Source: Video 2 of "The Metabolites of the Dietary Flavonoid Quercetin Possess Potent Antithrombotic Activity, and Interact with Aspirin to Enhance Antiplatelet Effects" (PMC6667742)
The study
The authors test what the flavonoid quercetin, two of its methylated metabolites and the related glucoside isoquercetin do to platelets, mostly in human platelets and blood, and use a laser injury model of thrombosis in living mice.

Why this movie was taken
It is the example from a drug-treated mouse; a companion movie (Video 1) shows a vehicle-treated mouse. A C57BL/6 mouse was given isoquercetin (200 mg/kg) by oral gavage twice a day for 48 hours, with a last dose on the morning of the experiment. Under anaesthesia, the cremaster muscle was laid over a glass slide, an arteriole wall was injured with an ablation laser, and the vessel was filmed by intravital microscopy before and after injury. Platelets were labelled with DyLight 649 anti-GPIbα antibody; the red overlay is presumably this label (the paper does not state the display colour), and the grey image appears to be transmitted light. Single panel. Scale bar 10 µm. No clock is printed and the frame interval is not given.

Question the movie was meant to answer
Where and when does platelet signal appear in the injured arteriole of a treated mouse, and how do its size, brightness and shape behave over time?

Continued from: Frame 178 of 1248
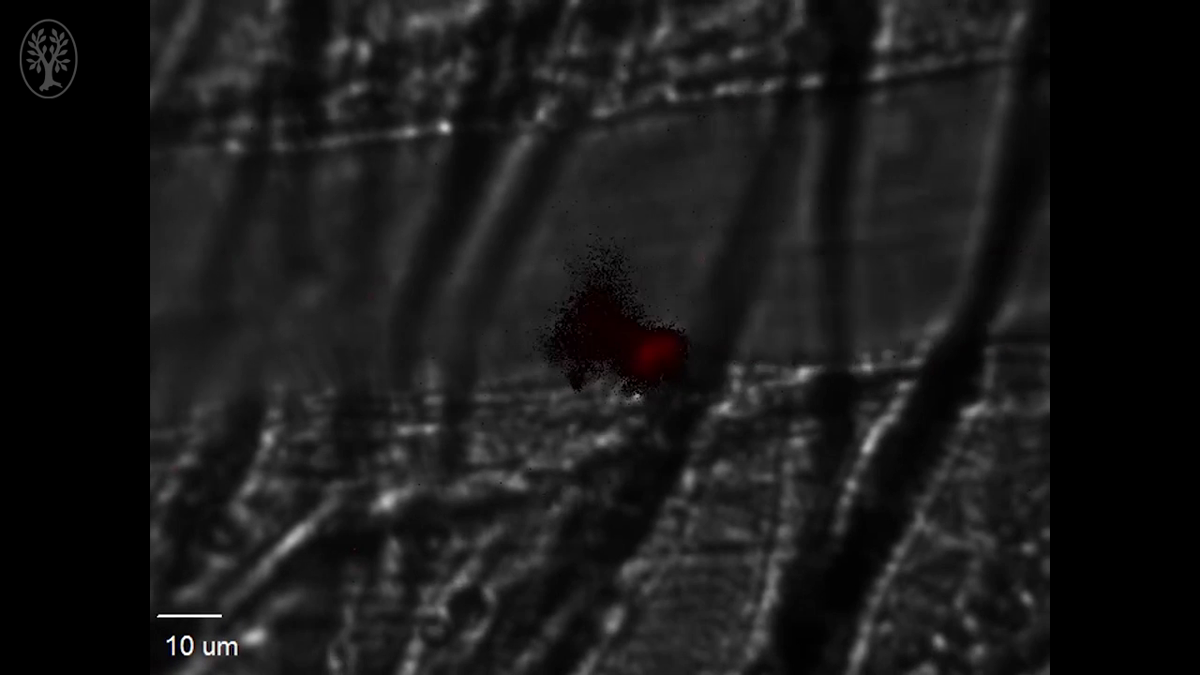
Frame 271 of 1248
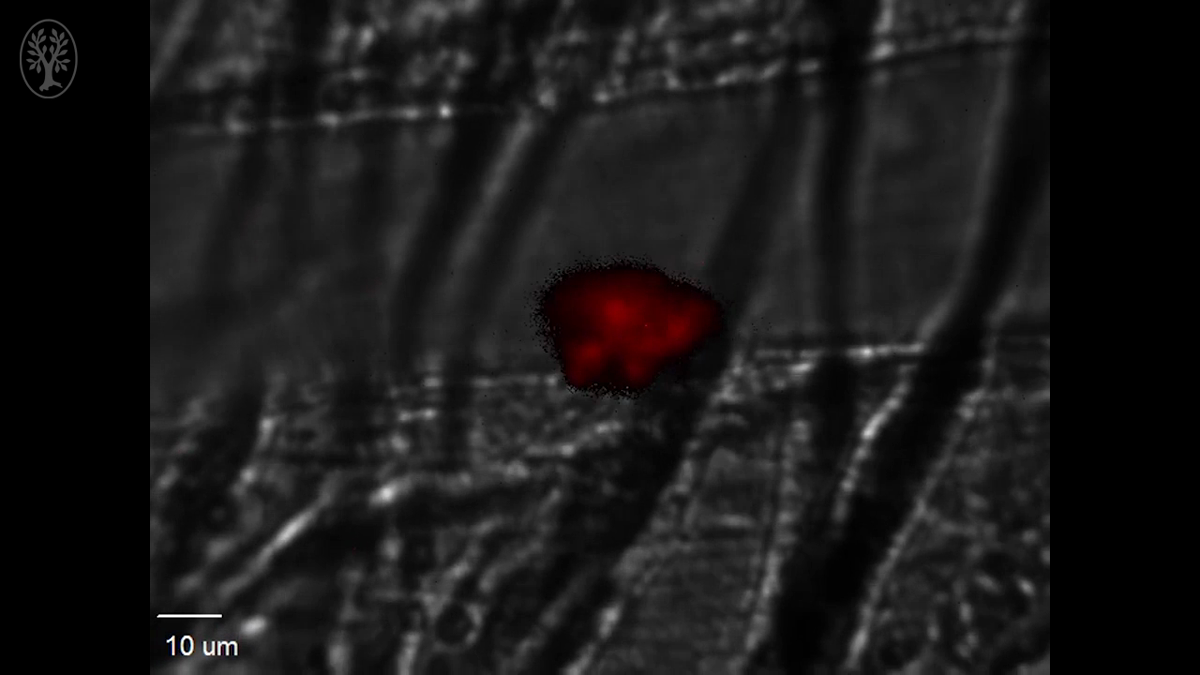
The treated mouse's platelets have rebuilt a thrombus on the site that shed the first one, so the injury is probably still thrombogenic. Anti-GPIbα signal rises mostly between frames 178 and 225: the remnant brightens and the faint upstream haze fills in and merges with it, which makes newly arriving platelets the better reading of that haze. Two feet now meet the wall, one at the early spur and one near the remnant, so adhesion probably has at least two anchor points.

A tail about 10 µm long grows downstream, thins by 225 and is gone by 255, through shedding or retraction. Unlike the first mass, this one stays in place, about 28 µm long and 40% across the lumen, and its total signal peaks near 240 at only about a third of the first mass's. Thrombin, fibrin and myosin-driven contraction could be strengthening it, but none is labelled.

Between about 240 and 271 the mass loses about a fifth of its area and nearly a third of its signal. Compaction alone would not remove signal, so some platelets probably leave, although the muscle also moves about 2 µm and focus shifts. Isoquercetin clearly leaves platelets able to re-form a thrombus.

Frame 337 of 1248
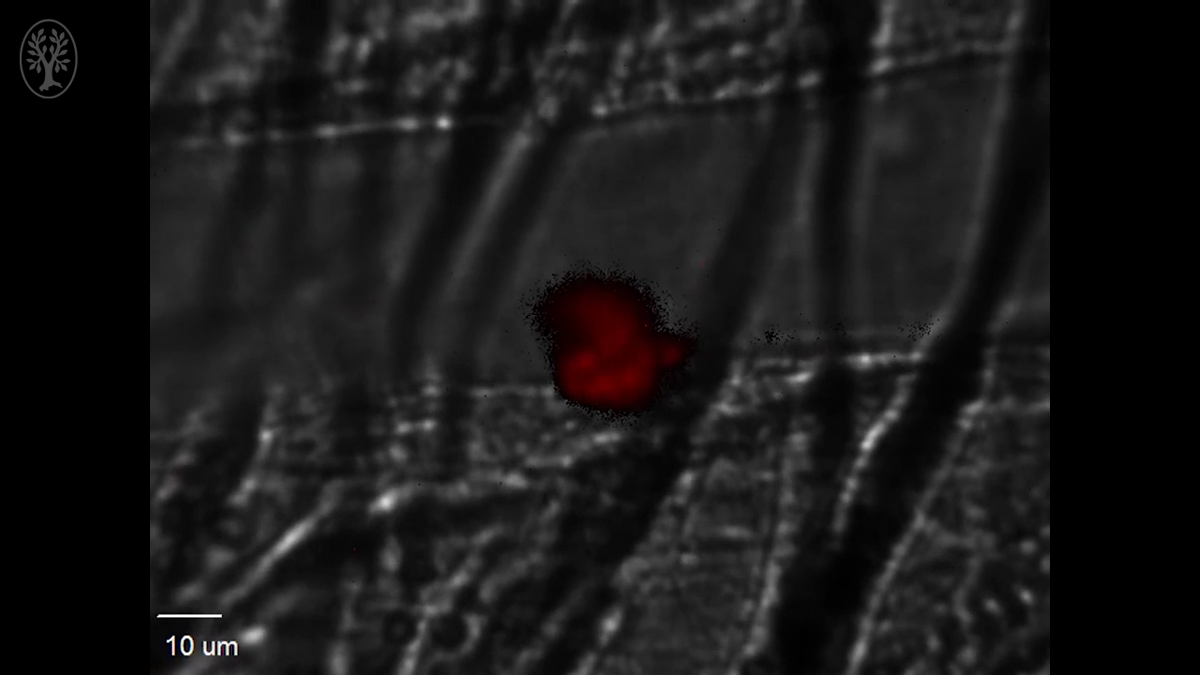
The treated mouse's rebuilt thrombus holds at the injury but loses its downstream shoulder, while its densest platelets end up nearer the wall. Most of the trimming occurs by frame 304: the anti-GPIbα-rich shoulder shrinks to a small nub, the main body's downstream edge retreats about 9 µm, and the upstream edge barely moves. The gap between the two feet fills in, giving a broader, brighter base, while the luminal part looks dimmer.

Faint, shifting GPIbα traces appear just inside the downstream wall from 282, strongest around 293–304. They are probably platelets shed in small numbers or briefly tethered there, which favours gradual loss over compaction alone. Contraction and new adhesion at the base could also contribute, though the muscle's shift of about 1–2 µm and slight refocusing limit that reading.

No large embolus is seen leaving, so this mass is probably better anchored than the first. Such trimming also occurs in untreated thrombi, so it does not isolate isoquercetin's effect.

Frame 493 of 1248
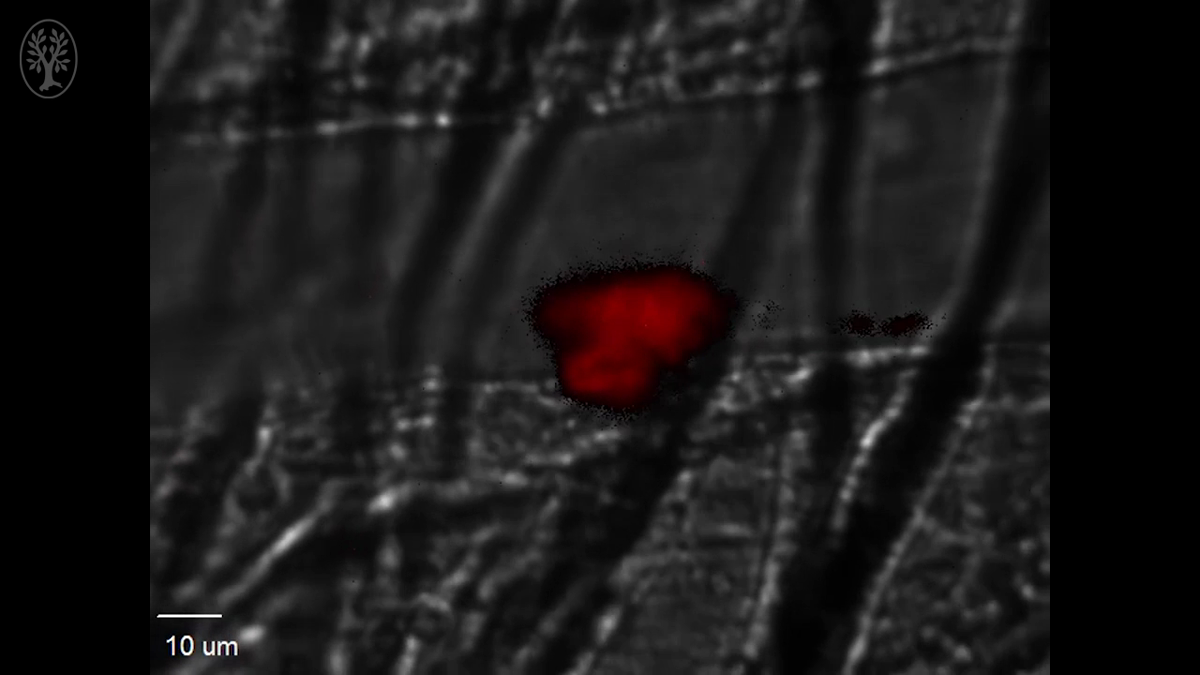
The treated mouse's thrombus has switched from trimming back to growth, adding platelets mainly on its luminal, downstream side while its base on the injured wall barely changes. Until frame 441 the main body changes little, apart from a thin tail that grows to about 14 µm. The tail is gone by 467, when a dim GPIbα patch lies just downstream. The shoulder then advances about 12 µm by 493, and the luminal part becomes brighter than the base.

The brightening means a net gain in platelets, not simple stretching, although the dense region's downstream lean suggests drag also deforms it. ADP and thromboxane probably recruit this outer layer through αIIbβ3. Dim patches 18–30 µm downstream, close to the wall, are probably shed platelets tethered briefly there, so gain and loss overlap.

The overhang recalls the first mass before it broke, but this one keeps its base. Isoquercetin has not stopped renewed recruitment.

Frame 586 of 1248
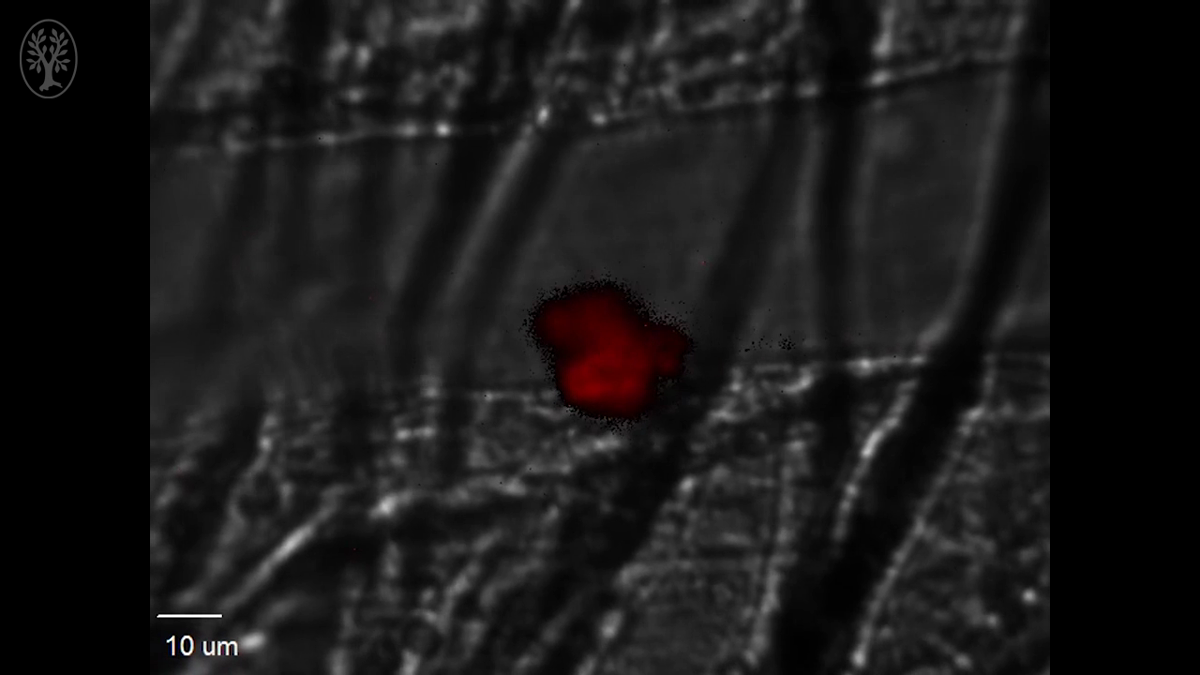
The treated mouse's thrombus completes a second cycle of growth and loss, and this time sheds its downstream lobe in two abrupt breaks while the base stays on the injured wall. By frame 509 platelets have built a bright lobe a few µm further into the lumen; by 541 its tip has advanced about 10 µm downstream, while the upstream edge stays fixed. A dim cleft opens between this lobe and the upstream luminal part, so drag is probably pulling a poorly bonded region away.

Most of the lobe is gone by 544, within three frames: the mass is about 18 µm shorter and has lost about 45% of its anti-GPIbα signal. Its stump then stretches a few µm downstream with no gain in signal, so platelets are being drawn out rather than added. It breaks off between 565 and 568, taking another third and leaving a small nub. Such sudden losses, with the base unchanged in brightness, mean two emboli rather than contraction or slow shedding, though neither is caught in flight.

The persisting base fits the more firmly bonded core described in other laser-injury work. Isoquercetin might weaken the outer bonds, but untreated thrombi shed too.

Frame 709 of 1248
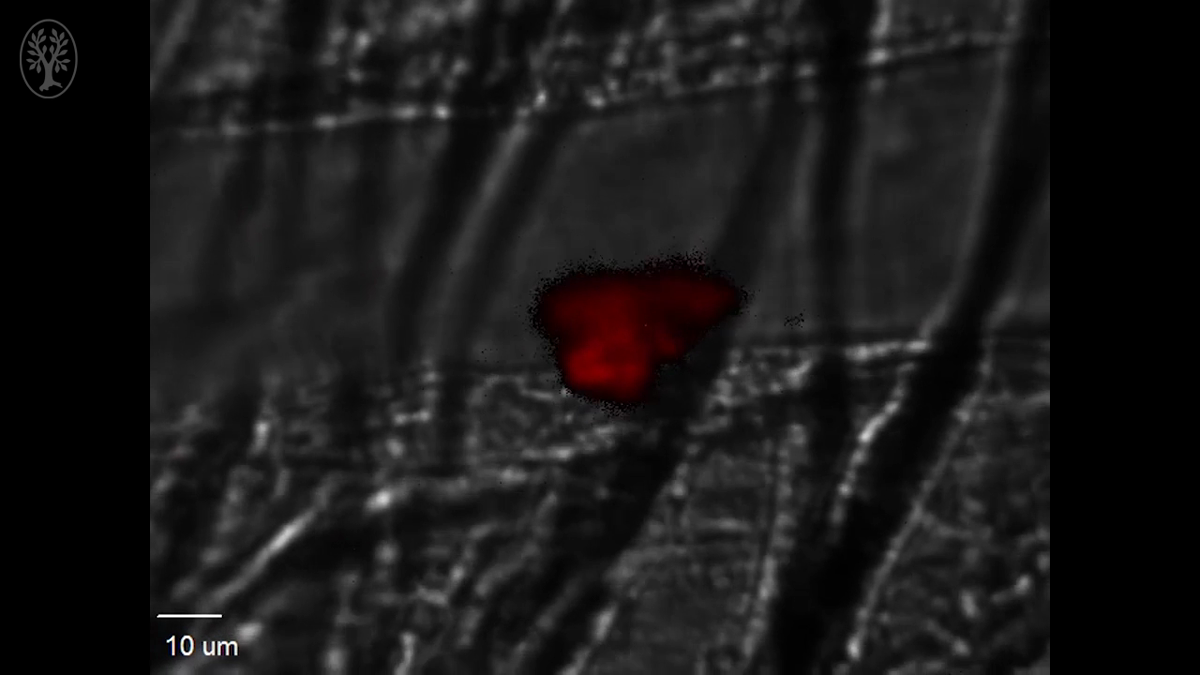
The treated mouse's thrombus begins a third cycle of outward growth, again building on its luminal, downstream side rather than spreading along the wall. Until about frame 668 gain and loss nearly balance: at 607 a thin tail points toward a separate GPIbα patch about 5 µm across, and both are gone by 627. The patch was probably a small embolus slowed or briefly tethered near the wall, since freely carried platelets would cross quickly.

A lobe then advances about 8 µm downstream, mostly by 689, overhanging wall with little signal beneath it. The middle of the mass also fills in and brightens, so platelets are being added, although drag probably shapes the lobe. The upstream edge and bright base stay fixed relative to the wall; the late 3 µm shift is the whole muscle moving.

Repeated recruitment onto the outer platelets suggests that agonists such as ADP and thromboxane still act there despite isoquercetin, though neither is measured.

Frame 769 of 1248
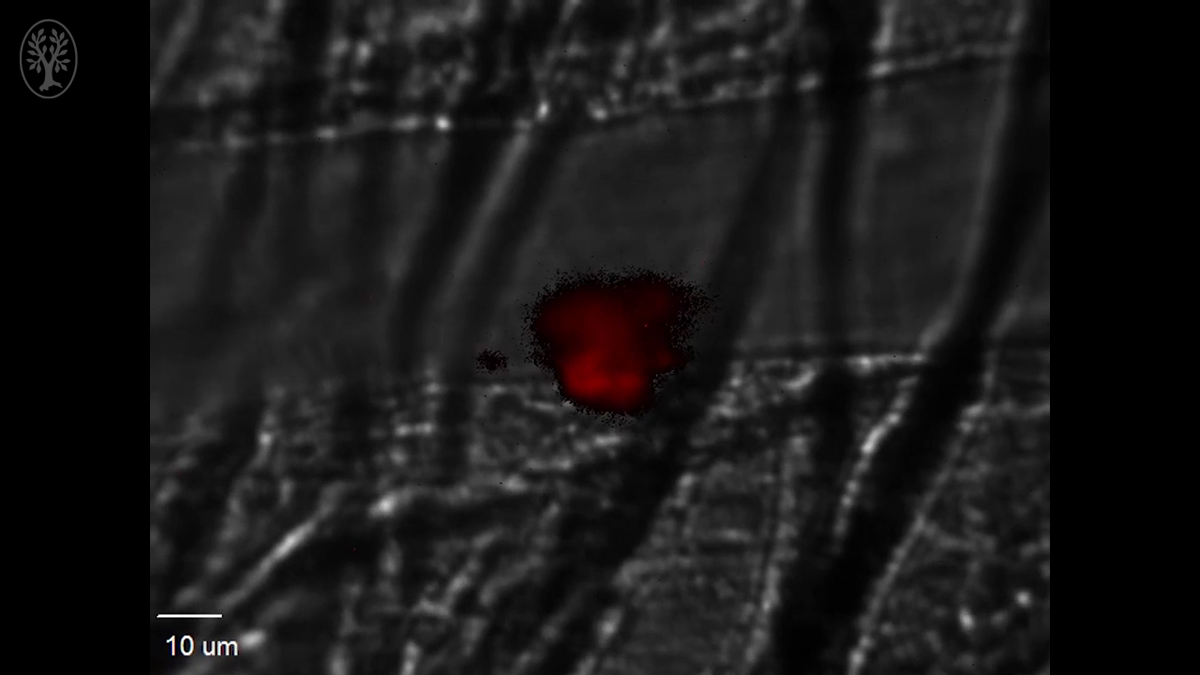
The treated mouse's thrombus breaks off most of its third downstream lobe in one abrupt step, then starts to refill the same shoulder, while its base holds at the injury. Until frame 748 the lobe changes shape but keeps most of its signal, narrowing to a point near 730, and a spike grows briefly from the lower nub around 739–742. Between 748 and 751 the luminal edge jumps back about 8 µm and the mass loses nearly a fifth of its anti-GPIbα signal. This is too sudden for contraction, so a small embolus probably tore away where the outer platelets were weakly bonded.

By 769 a dimmer shoulder has advanced about 5 µm downstream again. Total signal does not rise with it, so drag is probably drawing out platelets already there, perhaps with a few new arrivals. The base stays bright throughout.

From 748 a dim patch lies next to the lower wall, roughly 6–7 µm upstream of the mass; it weakens around 757, then lengthens toward the thrombus at 763 before separating again. Material shed downstream would not be expected there, so these are probably platelets tethering to endothelium activated beyond the main injury. Adhesion therefore seems to continue under isoquercetin, though this patch is near the detection limit.

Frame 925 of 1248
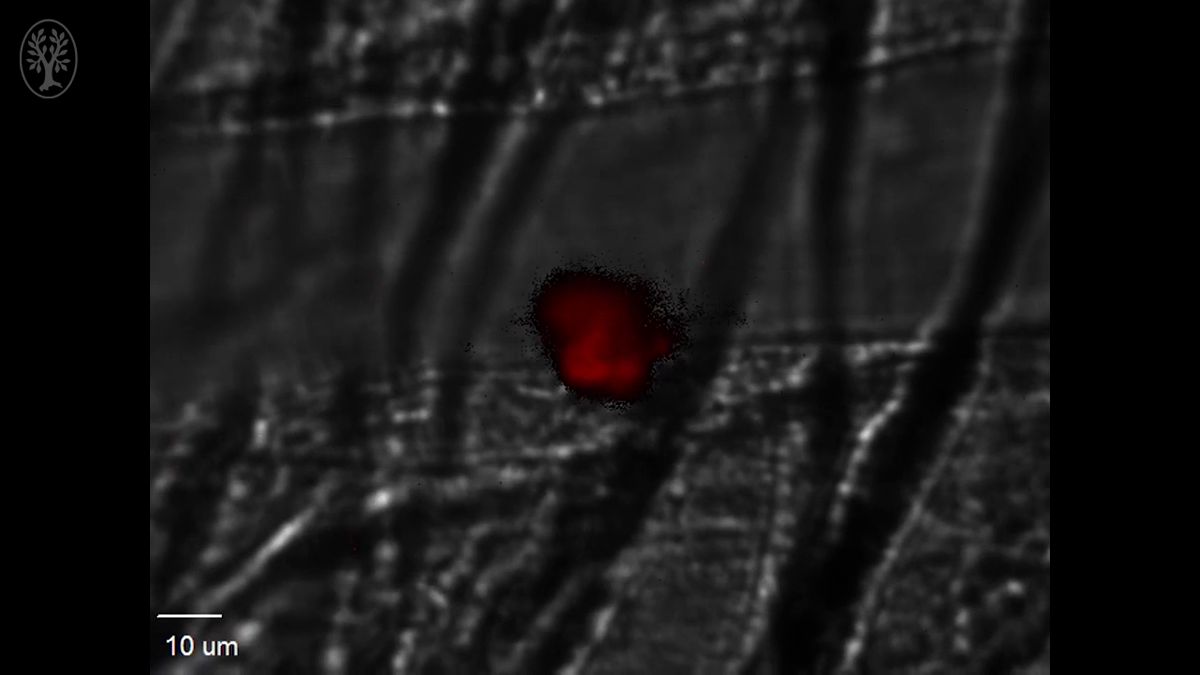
The treated mouse's thrombus draws out and loses its refilled downstream shoulder, then settles into a smaller mass with no fourth cycle of sustained growth. By frame 778 the dim shoulder has stretched about 8 µm further downstream; its link to the mass then fades, it lingers as a faint separate patch to 790, and it is gone by 796. Total signal falls slightly as it lengthens, so drag is probably thinning a loosely bonded layer rather than new platelets building it.

A rounded upper part is left above the small nub. The mass is most compact around 821, then changes little through 873, so platelet gain and loss probably nearly balance. Between about 892 and 904 a small anti-GPIbα-positive projection joins its upstream side near the wall, but this is gone by 910. Faint signal at the same upstream site around 862–874 fits platelets tethering briefly and then joining the thrombus or washing past. A faint streak leaving the luminal side at 886–904, with traces at 925, suggests small losses continue.

The base and upstream edge hold, while the late 2–3 µm shift is the whole muscle moving. Fading agonist supply could explain the weaker regrowth, as could isoquercetin, but untreated thrombi also shrink and stabilise.

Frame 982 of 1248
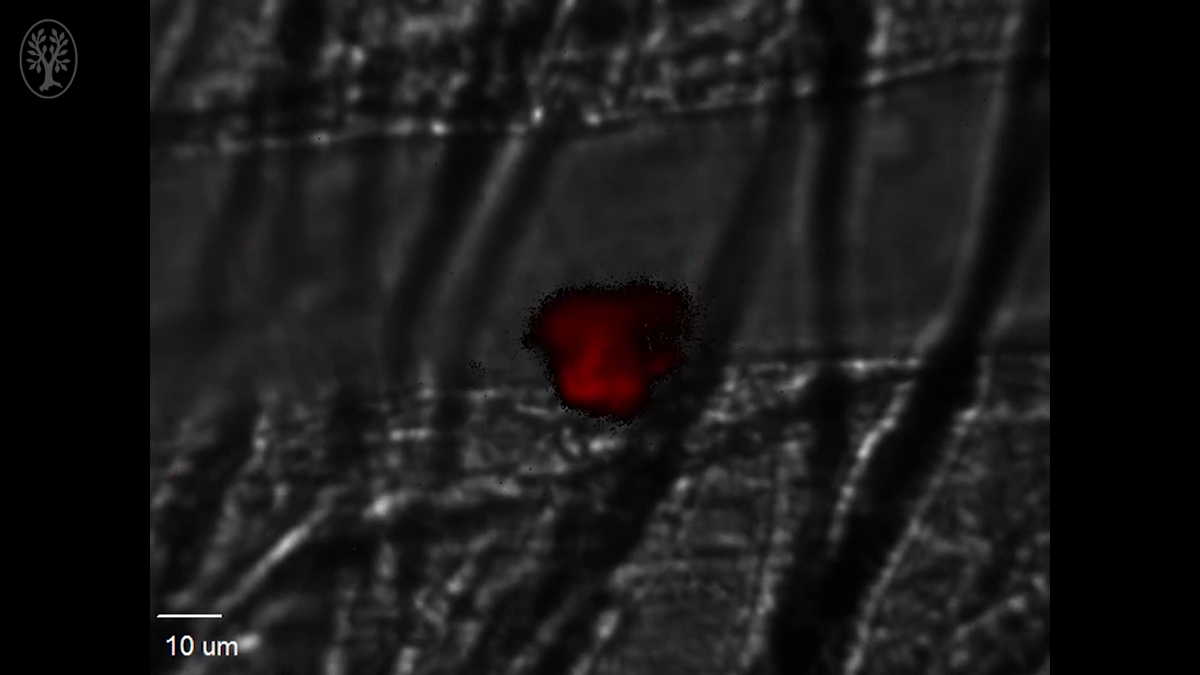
The treated mouse's thrombus resumes outward growth, so the settled mass of the previous note was a pause rather than an end to recruitment. A dim anti-GPIbα-positive shoulder advances about 5 µm downstream from the luminal part, mostly between frames 963 and 973, and is still present at 982. The base and upstream edge hold their places relative to the wall, while the whole muscle moves about 3 µm. The low signal suggests a thin or loosely packed layer; drag could also be drawing existing platelets downstream.

Faint GPIbα traces flicker along the lower wall about 8–12 µm upstream, briefly approaching the mass at 935 and recurring around 963–973. They fit platelets tethering and releasing near activated endothelium, although they are close to the detection limit.

Agonists released or generated at the site probably still recruit outer platelets. Growth is smaller than in earlier cycles so far, but isoquercetin's part in that remains untested here.

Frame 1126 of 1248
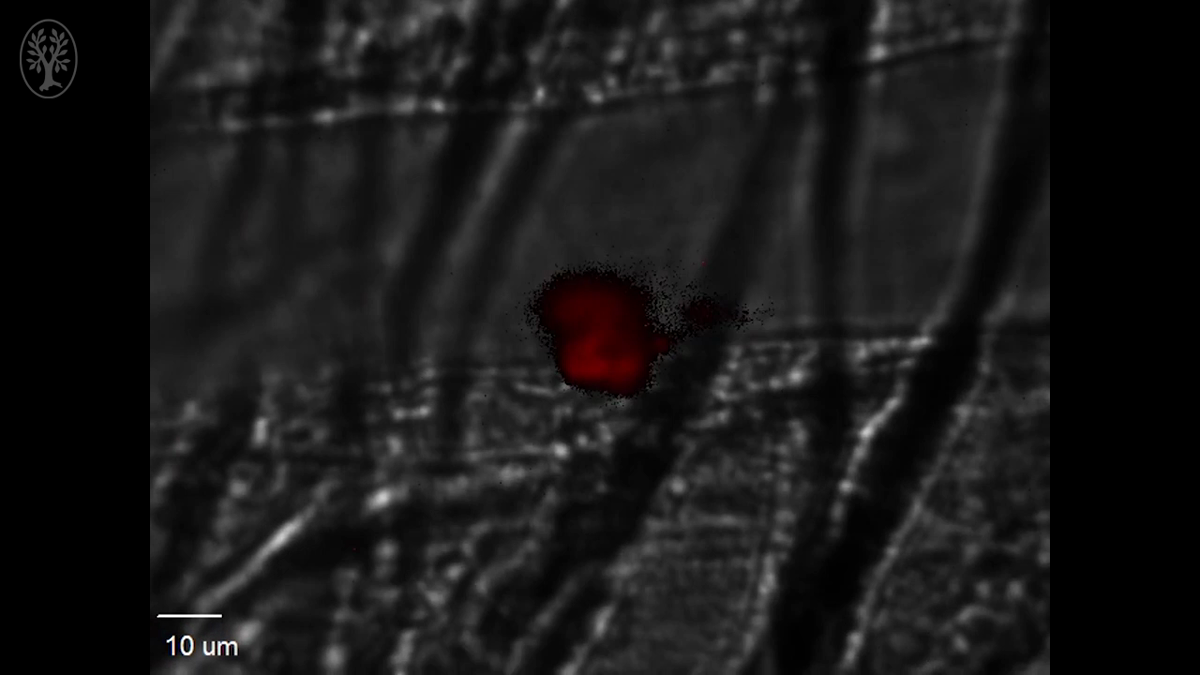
The treated mouse's thrombus fails to keep its new downstream shoulder, then catches platelets just beyond it and loses most of those too, while the main body stays anchored. The shoulder has gone by frame 1006, with the wall nub slightly longer, so that growth was short-lived; platelets were probably shed.

By frame 1042 a separate anti-GPIbα patch appears roughly 10 µm downstream of the main body, then widens to about 8 µm and brightens until about 1084. It moves about 4 µm downstream by 1102, when a dim strand links it to the nub. Freely carried platelets could not stay so long, so αIIbβ3–fibrinogen or VWF bonds probably tether them to the thrombus or to a wall outside the focal plane. About two-thirds of its signal then vanishes between 1108 and 1111, leaving a faint trace. The muscle is moving about 3 µm at this time, but the main body does not dim with that step, so a clump probably tore free.

The base dims by about a quarter over the interval, partly as focus changes with the moving muscle. Diffuse signal beyond the crest at 1030–1063 may be loosely held platelets. Isoquercetin has not stopped this recruitment and shedding, nor can its influence be isolated.

